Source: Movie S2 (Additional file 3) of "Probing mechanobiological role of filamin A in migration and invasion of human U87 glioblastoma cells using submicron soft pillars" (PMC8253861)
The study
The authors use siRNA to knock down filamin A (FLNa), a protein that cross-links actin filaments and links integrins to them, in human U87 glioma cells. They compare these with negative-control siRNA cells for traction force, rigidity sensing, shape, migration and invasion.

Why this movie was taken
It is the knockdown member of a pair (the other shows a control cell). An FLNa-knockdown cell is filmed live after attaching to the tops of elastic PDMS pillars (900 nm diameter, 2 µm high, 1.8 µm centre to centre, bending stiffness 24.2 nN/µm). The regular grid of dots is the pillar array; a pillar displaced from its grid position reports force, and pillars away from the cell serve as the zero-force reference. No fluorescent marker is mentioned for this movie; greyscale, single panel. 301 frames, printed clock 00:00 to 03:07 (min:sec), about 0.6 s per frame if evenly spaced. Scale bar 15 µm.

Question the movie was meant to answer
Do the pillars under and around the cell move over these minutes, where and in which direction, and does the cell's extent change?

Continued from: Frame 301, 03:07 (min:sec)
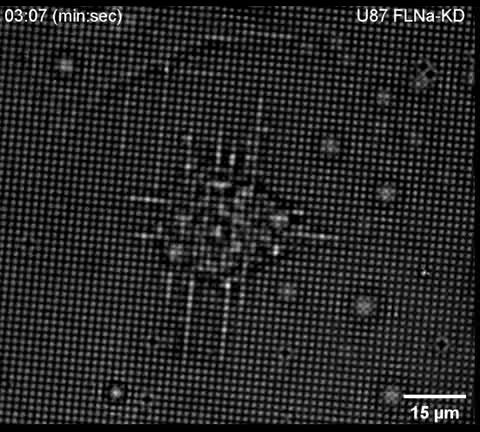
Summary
A U87 cell grips the pillar tops through integrins. Talin and filamin A link these to actin, myosin II pulls, and each post bends like a spring. With filamin A knocked down, the remaining linkers, such as talin, must carry the load.

Over 03:07 this compact cell stayed anchored in the same footprint, roughly 35 µm across, and appeared to hold a steady inward pull. On top of this, local activity moved around its margin. Neighbouring posts brightened and drew together by about 0.3–0.5 µm, then usually separated: at the lower right around 00:28–00:44, 01:39–01:54 and from about 03:02, at the upper left around 01:17–01:28 and 02:06–02:28, and near the right-hand tip around 01:24–01:51 and 02:24–02:40. Other changes, such as bright bridges at the upper margin and dark pockets, stayed in place and probably reflect a restless thin edge or cytoplasm changing how light passes the posts. No coordinated contraction was visible.

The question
Yes, in part. The cell's detectable extent does not change. Posts between about 8 and 15 µm from its centre sit on average 0.15 µm inward of the distant lattice, nearly 4 nN each; 95% of those resolved lean inward, most strongly at the lower margin (about 0.19 µm). This average is constant to about 0.01 µm, and it vanishes beyond about 17 µm. The whole array drifts by about 0.16 µm, including far from the cell, so that drift is not traction. Bending of light by the cell body could contribute to the inward offset, because the posts carry no label.

The changes over time are local: single post pairs at the margin approach and part, equivalent to about 4–6 nN per post if both bend. In the control cell, the inward deflection is steady and concentrated along its concave edges, up to about 0.5 µm (12 nN), and no post pair closed by more than 0.3 µm. This is one cell of each kind, with different shapes. Weaker but still present traction after filamin depletion would fit other work (PMC11347286), but this pair cannot prove it.

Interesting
1. Paired posts drawing together resemble the local contractions by which other cells test rigidity on identical pillars (PMC7672867). The tip pair did so twice, about a minute apart, with release between. The approach is clear in the images; that it is force is less certain, because the posts brighten at the same time. Fluorescent pillar tops with myosin inhibition would separate pulling from light redirection.

2. Most bright episodes move to neighbouring posts rather than repeat. A few sites do recur: the inner end of one upper lattice line peaks at about 00:32, 01:25 and 02:13. Three peaks do not prove a rhythm. Membrane and F-actin markers in many control and knockdown cells would show whether edge ruffles cycle there.

3. A post site at the right-hand tip darkens gradually after about 00:45, is almost black by 01:55, recovers slightly, and is black again from about 02:40 to the end. No displaced image of it appears nearby, so cytoplasm or a thin edge probably shades it. Confidence is good in the persistence and moderate in the cause; a membrane label would test it.

4. Two neighbouring posts inside the cell brighten in turn, at about 02:10 and 02:23. An organelle may be passing from one to the other, though separate spots fading in turn could look alike. Confidence is low. Labelling mitochondria or lysosomes and disrupting microtubules would test it.

